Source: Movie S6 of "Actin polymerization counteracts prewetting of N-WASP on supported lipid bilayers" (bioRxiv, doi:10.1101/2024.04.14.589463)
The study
N-WASP is a protein of the actin nucleation pathway, found in the cortex of the C. elegans oocyte. The authors work without cells: they add purified N-WASP to an artificial lipid bilayer on glass, with or without actin and the Arp2/3 complex, and film how the protein behaves at the membrane.

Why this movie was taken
It is the condition without actin or Arp2/3, for comparison with a matching movie that contains both. The protein is a mixture of His-tagged human N-WASP and its C. elegans version WSP-1 (500 nM in total, 250 nM each), in buffer with 150 mM KCl. The bilayer contains 1% Ni-NTA lipid, which binds the His tags. Green is N-WASP/WSP-1, 10% of it labelled with a 488 dye; nothing else is shown. Single panel, one confocal plane close to the bilayer, viewed face-on. The printed clock runs from 00:00 to 30:00 min over 181 frames, so about 10 s per frame. Imaging began right after the protein was mixed in. Scale bar 5 µm.

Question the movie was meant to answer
How do the amount and spatial distribution of N-WASP on the bilayer change over 30 min when no actin is present?

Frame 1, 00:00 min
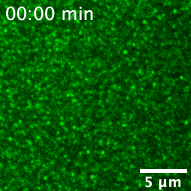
N-WASP normally relays signals from the membrane to actin. In cells, work elsewhere shows that it is held autoinhibited until Cdc42 and PIP2 open it, freeing its C-terminal VCA region to bring actin monomers to Arp2/3 and nucleate branches. Here its membrane recruitment is isolated: His tags on human N-WASP and worm WSP-1 bind Ni-NTA lipids, which should diffuse within a fluid bilayer, so the protein can arrive from solution, move laterally and meet its neighbours. Without actin or Arp2/3, no filaments can form to gather, hold or remove it. The experiment therefore asks what binding and N-WASP's own interactions do alone: whether it keeps accumulating, stays evenly spread, or clusters.

At the first time point, N-WASP already appears to be on or close to the bilayer, as a continuous, grainy haze with many scattered puncta near the resolution limit and no large domains. Tag capture has probably begun within the mixing time, although unbound protein just above the membrane may add to the haze. The puncta may be small N-WASP oligomers, but with only 10% of the protein labelled, and with detector noise, one frame cannot separate these from chance groupings of labelled molecules. The slight fall in signal across the field may reflect uneven illumination or focus rather than uneven binding.

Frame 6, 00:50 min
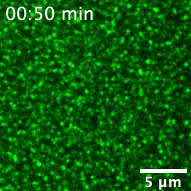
N-WASP is gathering into small, separate clusters on the bilayer within the first minute, without filaments to organise it. Over these 50 s the puncta become gradually brighter and better defined across the whole field, while the haze between them looks darker. The protein probably self-associates at the membrane: His-tag capture concentrates it, and each small oligomer then gains molecules from solution or by diffusion within the bilayer. How much protein arrives cannot be read, because the average brightness of the field stays the same to within 1% while its distribution changes, which suggests that the frames were rescaled to a common mean. What is reliable is that a growing share of the signal sits in clusters.

The pattern persists from one time point to the next, and much of it is already recognisable between 00:00 and 00:50, so many of the first puncta were real assemblies rather than detector noise or momentary groupings. Holding position this early suggests slow multivalent assemblies, attached by several tags or pinned at bilayer defects. Fainter puncta still come and go between time points, so fusion and exchange remain unresolved. The clusters stay near the resolution limit, with no large domains.

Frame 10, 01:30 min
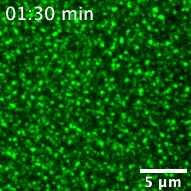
N-WASP keeps condensing into its small clusters, which become brighter and more distinct relative to the protein between them. The change is gradual over these 40 s and spread across the whole field, so it probably reflects many assemblies growing in parallel. The gaps darken as the clusters brighten, but with the mean brightness of the field held constant this shows only that the clusters hold a larger share. It does not show whether they draw on the dispersed membrane pool, by lateral capture or exchange through solution, or grow by fresh binding.

More clusters can now be followed: many hold their positions to within about their own width, and some brighten in place. That slow movement fits multivalent assemblies with drag from many lipid-bound tags, or pinning by the bilayer. A close-set group of puncta stays resolved as separate spots throughout, so contact or near-contact does not lead to rapid merging here. Growth by adding molecules therefore seems more likely than frequent fusion, although fusion of fainter puncta between frames could be missed.

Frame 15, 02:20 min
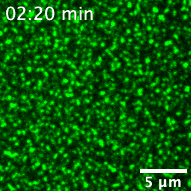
N-WASP keeps adding to its existing clusters, and some neighbouring ones now form short, irregular chains. Over these 50 s clusters become modestly brighter across the field and the gaps between them darker, with no sudden step, so their share of the signal is still rising; new binding and capture from the dispersed pool remain inseparable. Many of the brighter clusters stay within about their own width of where they were, so they persist for at least tens of seconds.

What is new is the shape of some assemblies. A few elongated or curved ones, about 1 to 1.5 µm long, hold their outline over successive time points instead of rounding up; one forms a clear arc by about 01:50 and keeps it at 02:20. They cannot be actin filaments, as there is no actin. They are probably clusters touching or lying too close to resolve. Slow rearrangement or pinning by the bilayer may prevent them from rounding. Low line tension is another possibility: fluid membrane clusters of nephrin, Nck and N-WASP are also irregular in outline (PMC4238058). Most clusters remain small and separate.

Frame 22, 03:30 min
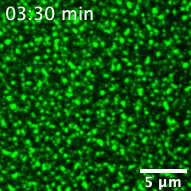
N-WASP is coarsening slowly: its clusters become slightly larger and further apart, with some of the faintest puncta no longer distinct. The change over these 70 s is modest, with no sudden step. The wider spacing suggests that some protein is now moving between assemblies, through molecular exchange or local merging, while any continuing arrival from solution is not measurable at this constant mean brightness. Many of the brighter clusters stay near their earlier positions, extending their lifetime beyond a minute.

Local rearrangements are now clearer. A crowded group resolves into two compact neighbours that then stay separate for tens of seconds. Elsewhere one cluster brightens while the one beside it dims, which fits transfer of protein or capture of a nearby small cluster, though 10 s sampling cannot distinguish them. One thin, curved chain becomes a shorter, thicker rod, whereas another now looks more like two spots. The chains noted earlier are therefore not all fixed: contacts probably loosen and reform, but too slowly for rapid rounding. No large domains have formed.

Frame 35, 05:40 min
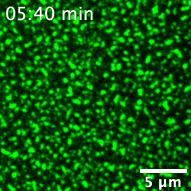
N-WASP continues to coarsen slowly without actin: over these 130 s its clusters become somewhat larger and their contrast with the protein between them still rises. Many clusters stay near their earlier sites, including a rod that keeps its length and tilt throughout, so some assemblies now persist for more than two minutes.

Joining is clearer than before. Two spots, one above the other, become a single elongated body by about 04:40 and have still not rounded a minute later, while a ragged group elsewhere becomes more compact. The close pair noted earlier looks bridged at about 04:30 to 05:00, yet is two lobes again by 05:40. The two chains that had changed shape by 03:30 also return at the same places: the curved one opens into an arc again by about 04:00, and the one that had become two spots is once more a thin streak, about 1.4 µm long. Protein is therefore probably lost and regained along fixed tracks of sites, rather than free clusters meeting by chance. Slow, incomplete merging fits viscous or gel-like assemblies, low line tension or pinning by the bilayer. Earlier I favoured molecular addition over fusion; local joining now seems to contribute too, though their shares remain unknown.

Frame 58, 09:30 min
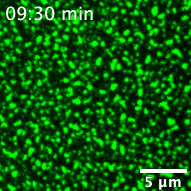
N-WASP has settled into a slowly remodelling array of clusters: coarsening continues, but 230 s bring only modest change. Almost nine in ten clusters are found at the same site nearly four minutes later, and the contrast between clusters and the protein around them rises only a little further. The remaining mobile pool is probably small, or exchange and cluster movement are slow. The brightest clusters reach the display limit, so further protein gain within them could be hidden.

Assemblies still reshape locally. An upright, elongated cluster bends into a hook from about 07:00, looks almost like a ring by 08:50, and is still hooked at 09:30 instead of rounding up. The curved streak noted earlier remains an arc throughout, with only its thin lower limb varying in brightness. Elsewhere, a compact spot becomes a larger, oblong cluster, probably by taking in a neighbour. The close pair keeps two lobes. Rearrangement without rounding shows that compaction is weakly driven here. That favours gel-like or pinned assemblies, but clusters with low line tension could also stay irregular while their molecules exchange.

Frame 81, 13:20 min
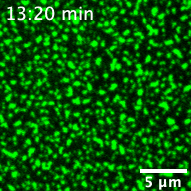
N-WASP is now close to a steady pattern on the bilayer: over these 230 s neither the share of signal in clusters nor their spacing changes much, and about nine in ten clusters keep their sites. Transfer of protein between the dispersed and clustered pools has therefore probably come near to balance. Whether new binding has stopped is unknown, because the mean brightness of the field appears to be held constant and would hide a uniform gain or loss.

The remaining change is local exchange and slow relaxation. The hooked cluster fills in by about 10:50 and then persists as a solid, upright body, so its earlier resistance to compaction was delay rather than complete arrest. Two neighbouring clusters elsewhere become a branched body by about 12:00 without rounding; this is among the largest local changes in the field. The close pair still keeps two lobes, and the long-lived arc stays curved. A few small clusters fade while some larger neighbours persist or thicken, which may be slow ripening. Slow, uneven relaxation still favours viscous or gel-like clusters, perhaps pinned by the bilayer.

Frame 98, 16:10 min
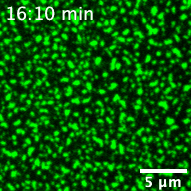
N-WASP holds a nearly steady pattern on the bilayer: over these 170 s neither the size nor the spacing of its clusters changes clearly, and the thin protein between them persists. Most clusters move only with a small shift common to the whole field, under 0.1 µm, which is stage drift rather than diffusion. Coarsening has therefore become very slow, probably because large assemblies barely move and exchange little protein, though balanced exchange would look the same.

Small rearrangements continue in both directions. Two neighbouring spots become one bent rod, while the formerly hooked cluster turns broader and less regular, with a notch on one side again, so its compaction was not final. A second curved strand, in two pieces at 13:20, becomes a continuous arc by about 14:40 and is still curved at 16:10. An open U-shaped cluster stays open, and the branched body has not rounded either. Weakly driven relaxation still fits gel-like or pinned clusters, and shows that such curved and branched shapes need no actin.

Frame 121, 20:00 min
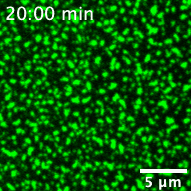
N-WASP has nearly stopped rearranging: over these 230 s its clusters keep their number, size and spacing, and almost all stay in place apart from a slight shift common to the whole field. Many small clusters persist beside larger ones, so ripening, suggested earlier, must now be very slow. The division of protein between clusters and the surrounding membrane is steady; a uniform gain or loss would be hidden by the constant mean brightness, and balanced exchange would look identical.

Shape is equally persistent. The second curved strand has stayed an arc for more than five minutes, the first for far longer, the branched body has still not rounded, and the rod and its neighbouring spot remain distinct. Only minor reshaping is visible: the bent rod joined by 16:10 weakens again, and the formerly hooked cluster remains notched. Droplets with strong surface tension would be expected to round faster. The assemblies may be kinetically trapped, by hardening of N-WASP's own contacts or by pinning, but low line tension is a rival: elsewhere, irregular nephrin-Nck-N-WASP clusters exchange their molecules within seconds to minutes (PMC4238058). The movie cannot separate these; photobleaching recovery could test whether molecules still exchange inside the static outlines.

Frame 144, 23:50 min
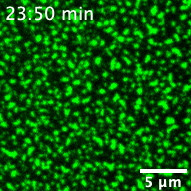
N-WASP has not visibly reorganised over these 230 s: nearly every cluster keeps its site, and neither cluster spacing nor the thin protein between them changes clearly. Some small clusters look a little fainter at the end, but the image becomes grainier at some time points and recovers, so this is no firm evidence of protein loss; bleaching could also contribute.

The curved strand has now stayed an arc for about nine minutes, though it looks slightly thinner. The branched body remains irregular, and close neighbours have not fused into round drops. Such persistence strengthens the case for kinetic trapping, by gel-like contacts between N-WASP molecules or pinning to the bilayer, over ongoing fluid coarsening. The survival of many small clusters beside large ones likewise suggests that net transfer between them is very slow. Without actin, then, N-WASP stays clustered on the membrane with no sign of dispersal, although balanced binding and release could continue unseen.

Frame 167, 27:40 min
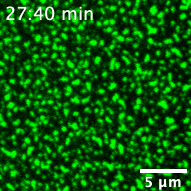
N-WASP remains arrested in its clustered state: over these 230 s almost every cluster, large or small, keeps its site and neighbours, apart from a slight shift common to the whole field. The small clusters that looked fainter earlier mostly persist, which argues against their steady loss to larger ones. Many clusters look marginally slimmer or dimmer at the end, but this is close to the frame-to-frame flicker. Uniform bleaching should be largely cancelled if the frames share a common mean, so a small loss of contrast could come from focus or a slight shift of protein out of the clusters.

The second curved strand has now kept its arc for about 13 minutes, and the rod and its adjoining spot still have not fused. Lasting contact without rounding is consistent with strong N-WASP contacts, pinning at the bilayer or low line tension. Without actin, membrane-bound N-WASP thus appears to settle into a stable pattern of many small clusters, neither dispersing nor coarsening into large domains, although molecules may still exchange within these fixed outlines.

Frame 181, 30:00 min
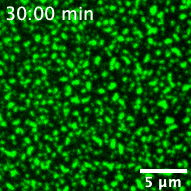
N-WASP ends the half hour arrested as many small clusters: over these last 140 s almost all keep their sites and neighbours, and neither their spacing nor the thin protein between them changes clearly. The second curved strand is still an arc, perhaps with a fainter lower limb, and the rod and its neighbour remain separate. No ragged or branched group can be seen to compact beyond the flicker between time points.

Without actin, then, clusters appear within a minute, coarsen for about ten and then stall, with no dispersal of the pattern. Whether the total amount on the membrane also holds steady cannot be judged from frames of constant mean brightness. The stall may reflect strong N-WASP contacts, slow diffusion of assemblies held by many tags, or pinning; filling of the limited Ni-NTA sites could also curb binding. In oocytes, WSP-1 condensates that contain F-actin live only about 10 s (PMC9477739), so clusters lasting many minutes here are far more stable. Artificially stable tag capture may contribute to that difference, as well as the lack of actin and Arp2/3.

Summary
N-WASP normally links membrane signals to Arp2/3 and actin. Here its His tags hold it on Ni-NTA lipids with no actin to organise or remove it, so its behaviour reflects binding and its own contacts. At 00:00 it is a grainy haze with faint puncta. By 00:50 puncta brighten across the field, many at sites already marked in the first frame, and by 02:20 they are distinct clusters, some elongated or curved. Protein from solution and from the dispersed membrane pool probably feeds them, and local joining contributes by 05:40. Coarsening slows by about 09:30. A few clusters still reshape until about 16:00: a hooked one fills in and later reopens a notch, and neighbours join into a branched body. From 20:00 to 30:00 nearly all keep their sites, including arcs and branched bodies that never round up. N-WASP thus probably self-associates into assemblies that become slow or trapped, by strong contacts, slow diffusion of many-tag clusters or pinning to the bilayer.

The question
Without actin, N-WASP changes from a haze into many separate small clusters, coarsens modestly until about 10 min, then keeps its pattern to 30 min without dispersal or large domains. The movie answers clearly for distribution (00:00, 02:20 and 09:30 show the change; 20:00 and 30:00 the arrest): clusters settle at about 28% of the area, typically 0.3 µm² each and about 0.7 µm apart. It does not answer for amount. The mean brightness stays within about 2% for 30 min, whereas it rises several-fold as human N-WASP alone adsorbs, so these frames were probably rescaled to a common mean, which hides adsorption, loss and bleaching. Bright clusters also reach the display limit. In the matching movie with actin and Arp2/3, N-WASP brightness falls after 06:00 to about 40% by 30:00 as filaments accumulate. That fits removal by actin, but bleaching is not excluded and this movie cannot serve as the control for amount. One label for both proteins cannot show whether human and worm forms share clusters.

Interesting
First, one arc lasts from about 02:00 to 30:00 without rounding. The persistence is clear; gel-like hardening is a moderate guess, with pinning and low line tension as rivals. Related nephrin-Nck-N-WASP clusters are irregular yet exchange molecules within seconds to minutes (PMC4238058), so a static outline need not mean static protein. Photobleaching recovery at early and late times would decide.

Second, cluster sites are set early: the pattern at 00:50 already resembles that at 30:00, and streaks that break up return in place. Fixed bilayer defects may seed clusters, but slow-moving assemblies would look similar; my confidence is low. A labelled lipid and repeats on fresh bilayers would test this.

Third, human N-WASP alone at 500 nM forms connected domains averaging about 2 µm² by 10 min, against 0.4 µm² here. WSP-1 may limit domain growth, but the same mixture looks coarser early in the matching movie, so bilayer or preparation could explain it. Varying the ratio at fixed total concentration, with unscaled intensities, would separate these.

